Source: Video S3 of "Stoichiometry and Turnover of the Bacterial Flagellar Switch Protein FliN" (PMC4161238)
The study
The authors label FliN, a protein of the switch complex (C ring) of the bacterial flagellar motor, with the cyan fluorescent protein CyPet in living Escherichia coli. They use fluorescence microscopy to study how many copies a motor holds and whether they exchange with the rest of the cell.

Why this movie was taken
It looks at where CyPet-FliN is in whole cells stuck to the coverslip, rather than in the tethered, rotating cells used for most measurements. The strain is JPA810: genomic fliN replaced by cyPet-fliN, sticky flagellar filaments, and cheY deleted, so motors turn only counterclockwise. Single greyscale panel; brightness reports CyPet-FliN (440 nm laser excitation). There is no separate cell outline or membrane marker. Exposure 40 ms per frame; the general methods give 25 Hz imaging, but the frame interval for this movie is not stated separately. 201 frames, 80 by 80 pixels; field of view 6 by 6 µm. No printed clock or scale bar.

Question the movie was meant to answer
How is CyPet-FliN fluorescence distributed in these cells, and how does it behave over time?

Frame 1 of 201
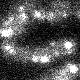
FliN is most of the lower wall of the flagellar motor's C ring, the cytoplasmic rotor assembly it builds with FliM and FliG. Stators push on FliG to turn the ring. In wild-type cells, phosphorylated CheY binds FliM and FliN and flips the ring to clockwise; without CheY these motors turn only counterclockwise. FliN also helps dock flagellar export cargo. Other work puts more than a hundred copies in a ring about 45 nm wide, so a whole motor should appear as one diffraction-limited spot.

At the start, CyPet-FliN is split between compact, bright clusters and a dim haze that fills the rod-shaped bodies and so stands in for the missing cell outline. The haze is probably unassembled FliN, or small FliM-FliN complexes, diffusing too fast to resolve in 40 ms. The lower rod, one long cell or two end to end, carries clusters along its flank and near both ends, as expected for E. coli's several scattered motors. Cluster brightness varies widely: the faintest may be partial C rings or out-of-focus motors, the largest several unresolved motors.

One frame cannot show turnover. The movie will test whether clusters stay anchored while the pool moves, and how both dim as CyPet bleaches under continued excitation.

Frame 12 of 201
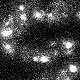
The haze of CyPet-FliN through the cell bodies fades quickly, with the steepest loss in the first few frames, while the clusters hold their places. The fading is probably photobleaching. FliN moving from the pool into motors would brighten clusters, yet none clearly gains, and the bright cores near the right end of the lower rod and in the neighbouring cell below shrink slightly. Flavin autofluorescence, also excited at 440 nm, may account for part of the early loss. The brightest clusters are clipped on the display, so their apparent resistance to bleaching does not show that motor-bound FliN is better protected.

With less haze, faint flank clusters stand out in fixed positions; their flicker is within the noise. Diffusing complexes would have spread over these 12 frames (about 0.4 s at 25 Hz). Fixed positions fit C rings held by the MS ring and the rod and its bushings through the peptidoglycan. Exchange cannot yet be judged.

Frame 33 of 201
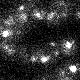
Bleaching now plainly reaches FliN in clusters as well as the remaining pool, and most clusters stay put. Over these 21 frames (about 0.8 s at 25 Hz), the shoulder of the large left-hand cluster weakens and dips into the noise in this frame; it is probably a dimmer neighbouring motor. Two clusters near the left end of the lower rod fade to faint patches, and several in the upper cell also fade.

The dimmer of the paired flank clusters does more than weaken: averaged over several frames, it moves about 0.1 µm away from its partner. Cell drift would have carried the other clusters along, so this assembly may be less firmly anchored.

FliN leaving the rings could also dim the clusters, but simultaneous loss across cells, with no surrounding pool gain, favours bleaching. In tethered-cell studies, exchange of the partner FliM takes tens of seconds, so little turnover is expected here. The cluster in the neighbouring cell barely changes, but it remains clipped, so hidden loss is likely; its persistence cannot show replenishment by fresh FliN.

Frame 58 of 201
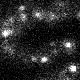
Most clusters of CyPet-FliN hold their places for another 25 frames (about 1 s at 25 Hz) and dim more gently than the haze did at the start, the clearest dim ones by about 15-35%. The cluster at the right end of the lower rod contracts to a smaller core early in the interval, then changes little; the faint flank clusters nearest it weaken, and the upper cell's clusters lose contrast amid frame-to-frame flicker. No cluster appears or clearly gains, so continued bleaching still explains the decline, though slow FliN exchange could be hidden beneath it.

The flank pair's dimmer partner keeps moving outward, to about 0.8 µm from its neighbour, and stays there for about half a second. Isolated clusters of similar brightness hold to within about 0.03 µm, so this is real motion. It could be an incomplete basal body in the inner membrane not yet fixed to the wall.

Fixed spots do not mean stalled motors. A C ring turning about its own axis stays centred, and at 45 nm across its rotation is unresolvable here.

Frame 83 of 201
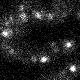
Most motor-bound FliN keeps its place for another 25 frames (about 1 s at 25 Hz) while its fluorescence slowly declines. The large left-hand cluster loses some of its bright core, and the neighbouring cell's cluster, until now too clipped to judge, shrinks modestly too, so its CyPet-FliN is probably bleaching like the rest. The dimmer partner beside the left-hand cluster persists at the same place, supporting a separate neighbouring motor.

Two dim clusters do move. The flank pair's partner drifts back to about 0.7 µm from its neighbour, and the fainter cluster between the pair and the rod's right end shifts by about 0.2 µm, while another faint cluster close to it stays fixed.

The absence of brightening does not rule out exchange. The laser bleaches the free pool as well as the rings, so many FliN subunits joining a motor would already be dark. In other work, FliM and FliN exchange on a time scale of about a minute and the extent depends on rotation direction (PMC6700473); measuring this requires bleaching motors and then allowing time for fluorescent subunits to replace bleached ones.

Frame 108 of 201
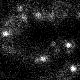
Most C rings stay in place for another 25 frames (about 1 s at 25 Hz) while their CyPet-FliN keeps bleaching. The brighter of the paired flank motors loses much of its saturated core, and the upper cell's central cluster softens. The two clusters at the lower rod's left end and the rightmost distinct one in the upper cell now barely rise above the haze in a single frame. That does not mean these motors are coming apart: if all clusters bleach by a similar fraction, those with the least signal sink into noise first.

The flank pair's dimmer partner comes closer to its neighbour, from about 0.7 to 0.6 µm, and shifts slightly across the cell. The approach builds over the interval, so it is motion rather than one noisy frame. The neighbour does not shift with it, so the cell is not rolling.

Most other clusters keep their spacing, so the bodies are not turning. A tethered, rotating cell would sweep off-axis motors around arcs. Here the body is stuck, so a motor whose sticky filament is also attached is probably stalled, while one with a free filament could still spin, unseen.

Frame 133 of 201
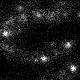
Nearly all C rings remain in place for another 25 frames (about 1 s at 25 Hz), and their CyPet-FliN dims gradually, the bright clusters by about a tenth, as expected when many fluorophores bleach independently. With over a hundred FliN copies per ring in other work, losing one fluorophore changes a motor's brightness by less than 1%, well within this noise. A motor whose ring came off as a unit would drop abruptly and stay dark, and none does. The motor at the lower rod's right end now has only a small bright core, but it flickers on the way, so its decline is less abrupt than the end frames suggest.

At that rod's left end, two faint patches keep returning at the same places, as two dim motors would. The flank pair's dimmer partner is clearly separate but stays close, about 0.6 µm from its neighbour, rather than returning to its earlier, wider spacing. Its displacement has now lasted over a second. No cluster shows sustained brightening, so exchange remains unresolved.

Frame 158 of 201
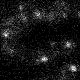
Most C rings again stay anchored for 25 frames (about 1 s at 25 Hz), and their CyPet-FliN continues its slow bleaching. The large left-hand motor ends with a smaller bright core, and its dimmer neighbour is now hard to separate from the haze. The neighbouring cell's motor also softens slightly. The brighter flank motor dips, then recovers within four frames; a change that brief is noise, not FliN leaving and returning. Its dimmer partner stays close, slightly under 0.6 µm away.

The remaining haze still outlines the upper cell. It loses roughly 15% here and the clusters about 7%, both far slower than the haze lost light at the start. Pool and rings share the same illumination, so CyPet in both should bleach at roughly similar rates. A fast early phase followed by slow decay therefore suggests a mixed signal: probably rapidly bleaching flavin autofluorescence, or CyPet entering a dark state, on top of slower CyPet bleaching. The early haze loss is thus a poor measure of how much free FliN was present, or of how much joined motors.

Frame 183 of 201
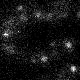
Most motors stay anchored for another 25 frames (about 1 s at 25 Hz), and their CyPet-FliN keeps bleaching: averaged over the brighter clusters, signal falls by about a tenth despite flicker. The flank pair's dimmer partner behaves differently. It moves away from its neighbour again and, partway through, dims to less than half before beginning to recover. Bleached fluorophores would not come back like this; the assembly has probably left the focal plane for a moment, though two unresolved dim clusters flickering in turn could look similar.

The total time, about 7 s, separates two behaviours. Several clusters hold to within about 0.03 µm, as motors fixed through the peptidoglycan should. The flank partner has wandered back and forth by about 0.25 µm, too little for a free cytoplasmic complex, but reasonable for a large assembly moving slowly or loosely confined in the inner membrane. The large left-hand cluster has also shifted, by about 0.1 µm, but uneven fading of two unresolved motors could move its centre. Immobile aggregates of tagged FliN could stay fixed too, though the scattered flank sites fit motors better.

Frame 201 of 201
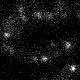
Most C rings hold their positions to the end, about 8 s in all at 25 Hz. Individual motors flicker too much to show it, but together they lose about 7% over these last 18 frames, so bleaching continues. The left-hand motor dips and then recovers. The brighter flank motor and the neighbouring cell's motor remain bright. The pair at the lower rod's left end is still faintly visible, so these motors had faded toward the noise rather than come apart.

The flank pair's dimmer partner settles about 0.77 µm from its neighbour, near its widest spacing, and its brightness returns to the level before its dip. FliN loading would not coincide so neatly with movement; an assembly returning to focus fits better. A companion recording of stuck JPA811 cells shows a spot moving off a bright cluster, so mobile CyPet-FliN assemblies are not unique to this cell.

The cells thus keep FliN in mostly anchored assemblies, a few mobile ones, and a dim cell-wide signal that is probably part free FliN, part autofluorescence. Anchoring does not mean fixed composition: in other work, counterclockwise motors hold about 1.3 times as much FliM and FliN as clockwise ones, through remodelling over about a minute (PMC6700473), which would be missed here.

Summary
FliN forms most of the lower C ring, the rotor assembly that stators turn by pushing on FliG. The MS ring, rod and bushings anchor each motor in the envelope. Assuming 25 Hz, the movie lasts about 8 s. At the start, CyPet-FliN occupies bright clusters, probably single or unresolved groups of motors, above a cell-wide haze, probably part free FliN and part autofluorescence. The haze loses a third to a half within about 0.4 s (by frame 12), then fades more slowly, by roughly another 70% by the end. Clusters dim more gradually: loss is plain by 1.3 s (frame 33), and by 4.3 s (frame 108) the faintest barely exceed the haze. Photobleaching best explains this, since all the cells fade together. Most clusters keep their places, several to within about 0.03 µm. The exception is the dim partner of the flank pair, which wanders about 0.25 µm: its distance from its fixed neighbour goes from about 0.8 µm (frames 34-58) to under 0.6 µm (frames 134-158) and back to 0.77 µm at the end. It dims around frames 161-180 and then recovers, probably by leaving and re-entering focus. A second faint flank cluster shifts by about 0.2 µm. Motor rotation, if any, is unresolvable: a 45 nm ring turning about its own axis stays one fixed spot.

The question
The movie answers partly. Distribution is fairly clear: frame 1 shows CyPet-FliN in several clusters per cell, along the flanks and near the ends, plus a diffuse cell-wide signal. Over time both signals fade, most clusters stay anchored on a scale of seconds, and at least one dim cluster moves. Motors fit the fixed clusters best, but without a motor or membrane marker, immobile aggregates remain possible. The mobile one may be an incomplete or unanchored basal body, or a small FliN aggregate. Whether FliN exchanges is not answered. The whole field is bleached continuously, incoming subunits may already be dark, and exchange takes longer than the recording. The one brightening accompanies movement, so it is not evidence of FliN joining. The free FliN fraction cannot be read from the haze.

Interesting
1. Clusters differ greatly in brightness within one cell (frame 1). This could mean partly built C rings, several unresolved motors, or differences in focus. The variation is certain, its cause is not. Z-stacks, calibrated copy counting and a second label on FliG or the hook would separate these.

2. The dim flank cluster moves while its bright neighbour, under 1 µm away, does not. The motion is well supported, because comparable isolated clusters stay still, and a companion recording of JPA811 cells shows a moving spot too. What the cluster is remains a guess: an MS ring with FliN but no rod through the wall, or an aggregate. Two-colour tracking with FliF or hook labels, and rod mutants that cannot anchor the basal body, would test it.

3. The haze fades in two phases, fast by frame 12 and then slowly. Flavin autofluorescence or a CyPet dark state could cause the fast phase; free FliN joining motors is unlikely, since no cluster brightened then. The two phases are moderately sure, the cause uncertain. An untagged parent strain, a strain with free CyPet, and a dark pause before re-imaging would distinguish them.

